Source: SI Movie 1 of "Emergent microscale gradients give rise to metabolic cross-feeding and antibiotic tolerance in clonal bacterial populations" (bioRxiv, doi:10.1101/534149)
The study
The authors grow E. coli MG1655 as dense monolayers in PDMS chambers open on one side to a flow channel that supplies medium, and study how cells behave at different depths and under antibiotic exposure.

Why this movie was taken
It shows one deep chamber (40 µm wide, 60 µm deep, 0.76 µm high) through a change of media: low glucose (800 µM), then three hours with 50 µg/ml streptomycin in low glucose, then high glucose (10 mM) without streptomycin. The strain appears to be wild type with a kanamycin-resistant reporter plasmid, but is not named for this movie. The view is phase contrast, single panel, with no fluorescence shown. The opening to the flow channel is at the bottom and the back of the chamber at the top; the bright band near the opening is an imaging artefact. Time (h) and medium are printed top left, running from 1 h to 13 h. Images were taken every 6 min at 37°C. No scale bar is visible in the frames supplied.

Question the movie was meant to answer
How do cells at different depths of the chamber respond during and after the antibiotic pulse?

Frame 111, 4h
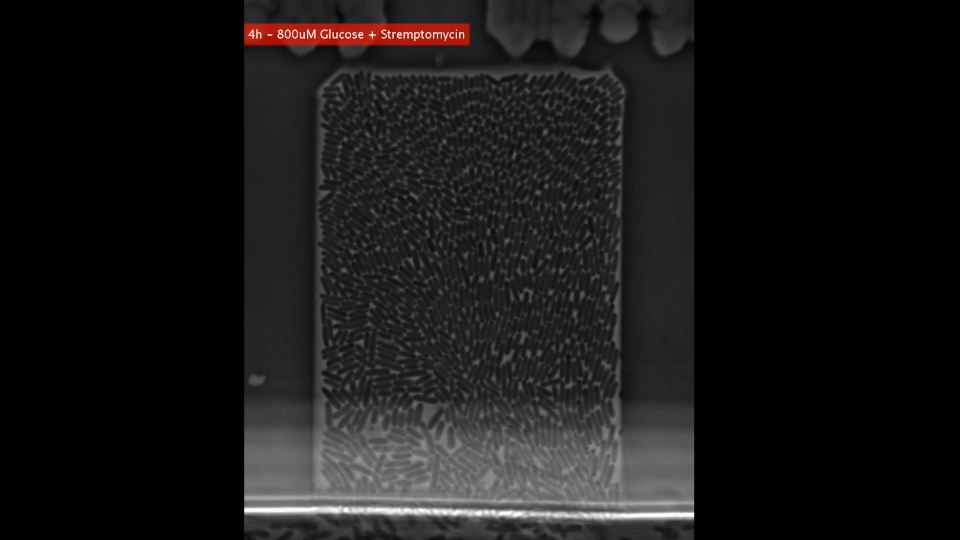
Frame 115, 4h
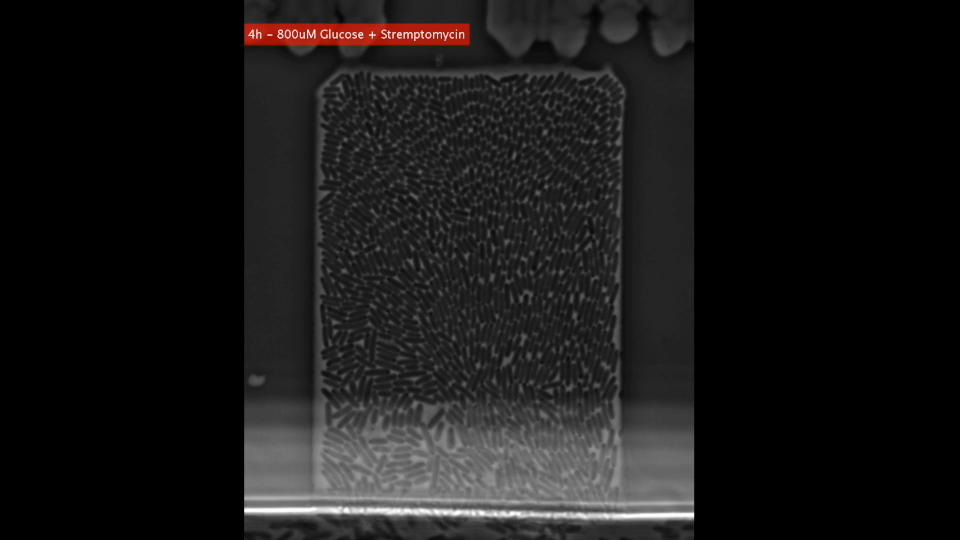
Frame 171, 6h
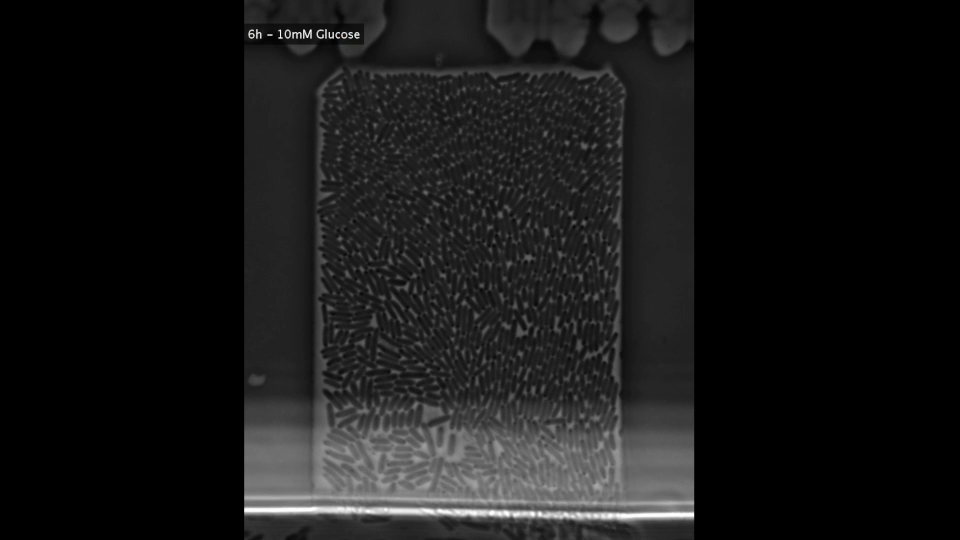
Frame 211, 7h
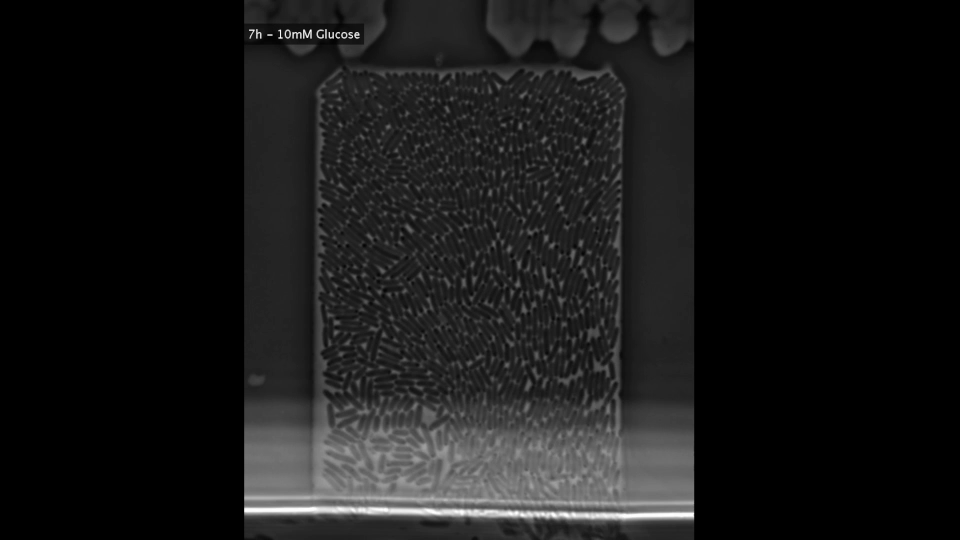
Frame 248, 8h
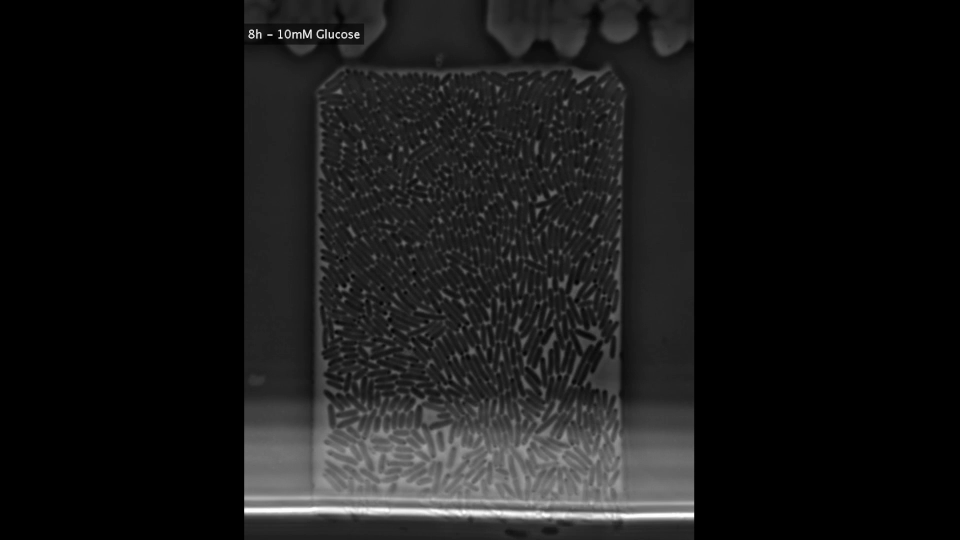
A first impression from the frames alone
Dense polar spots appear most clearly at intermediate depth, in cells that keep growing under the drug. Frames: a few rod tips darken around frame 111. By frames 136-197 many rods around mid-depth carry a compact dense spot, while rods near the back wall mostly lack one. Spot-bearing rods are still carried outward, and neighbouring rods are expanding. Known: streptomycin causes mistranslation and can produce polar protein aggregates. Inference: aggregate load may peak where translation continues but is faulty. It would be lower where growth stopped early (front) and where translation was minimal (back). Visible damage would then be greatest in slowly poisoned cells, not in the most sensitive ones, and would not simply predict arrest.

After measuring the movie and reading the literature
Streptomycin leaves dark clumps at cell ends
During streptomycin, dense dark dots appear at the ends of bacteria in the parts of the chamber that were growing when the drug arrived, and hardly at all in the non-growing back; most dotted cells lie where growth then stops, but some lie where the population keeps expanding.

Three tests this case needs could not be run: a protein-aggregate label, a drug-free glucose shift, and single-cell elongation. What follows concerns dark spots, with protein aggregation inferred.

Streptomycin makes ribosomes misread, and E. coli gathers misfolded products at its poles. The first reader saw polar spots and proposed that they peak at mid depth, in cells that keep growing.

The spots are real. A strict detector finds 1 at frame 60 and 46 at frame 165, none of those 46 in the non-growing back, where injected spots are recovered best. Of 80 looser detections at frame 138, 48 are re-found at frame 151, against 5% by chance. The one other movie repeats the onset in its best-measured strip, in cells that then arrest; its other strips show few. The step in depth matches growth before the drug, consistent with damage where translation was running. Cause is untested.

The two refinements hold less well. Detection of weak spots is poorer toward the opening, and correction shrinks the mid-depth excess to about 1.2-2.8 fold; front cells plainly carry some. And 51 of 76 tracked spots lie where expansion has almost ceased, so their outward travel is largely pushing from behind. Front bands stop first and gain spots afterwards, so early arrest does not prevent spots.

A minority supports the reader. Of 25 spots beside the dormant zone, 15 sit in neighbourhoods expanding faster than 0.1/h, against 16 of 156 points in the arrested front. Spotted and unspotted neighbourhoods there expand alike. These local estimates are noisy and include neighbours.

Some measurements cut against a clean story. Detections do not fall to zero by frame 428, though few spots are seen by eye, and the back gains some after the drug. Contrast shifts with the medium change.

The paper reports growth and survival by depth, not spots. Govers and colleagues showed streptomycin bodies in phase contrast marked by IbpA, and a rise and fall of aggregates with heat severity. What is left is a spatial example, in one deep and one shallow chamber, of a known response. An IbpA-msfGFP strain in this chamber, with a drug-free shift, would decide the mechanism and whether border cells carry most.

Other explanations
1. Optical or focus artefact, about 10% for the whole effect. Against: same optics before the drug give almost none; 48 of 80 are re-found 13 frames later. For: contrast changes at the media switch (local range at the back falls from 20 to 15), so post-drug rises may be partly optical.
2. Dense polar cytoplasm from nucleoid change, plasmolysis or dying cells, about 10%. For: 51 of 76 spots lie in arrested zones. Against: discrete round bodies, some in expanding material.
3. Aggregated plasmid-encoded reporter protein as sole cause, about 5%. Fig. 2 shows acs reporter highest at the back and ptsG at mid-depth; a ptsG-reporter contribution to a mid-depth excess cannot be excluded. Against: pre-drug cells carry almost no spots, and the back has almost none under drug.
4. Mid-depth excess from falling detection and outward crowding rather than slow poisoning: contributes, so the peak is not accepted as shown.

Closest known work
PMC6112618 (Govers 2018), opened in passages, checks: nearest. Same: MG1655; sublethal streptomycin gives phase-visible bodies marked by IbpA; for heat, bodies go to poles, bearers grow nearly normally, and aggregates rise then fall at the harshest doses; streptomycin is said to behave similarly after stress. Differs: no nutrient gradient; the rise and fall was heat, not streptomycin. Left as new: the spatial step across a growth gradient.
PMC6147132, opened in passages, a check: IbpA-tagged polar aggregates, 6 µg/ml streptomycin, growing cells; no spatial structure.
PMC12802146, one passage read, a check: aggregates and aging, not this drug.
PMC10959953, abstract only, a check.

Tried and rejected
Absolute grey thresholds overstated the mid-depth peak; replaced by contrast-normalised detection with injections. One script returned nothing and was rerun smaller. Against my reading: (1) detections do not return to zero after the drug (strict 2/16 at frame 428; looser counts 6-17 per bin); by eye discrete spots are few by then, so these may be diluted inherited bodies or false calls, undecided. (2) Strict back counts rise to 14 at frame 281, and a few look genuine; my earlier statement that this rise vanished under the strict detector was too strong. (3) Only 36 of 80 detections survive 27 frames; the pre-drug comparison had just 6 detections, 2 re-found. (4) 13 of 51 outer spots also exceed 0.1/h, so 'most spotted cells have stopped' is a statement about zones, not measured cells. Cell segmentation is rough. Flow near the opening after frame 201 is unreliable. Searches found no streptomycin aggregate map across a gradient; limited search.

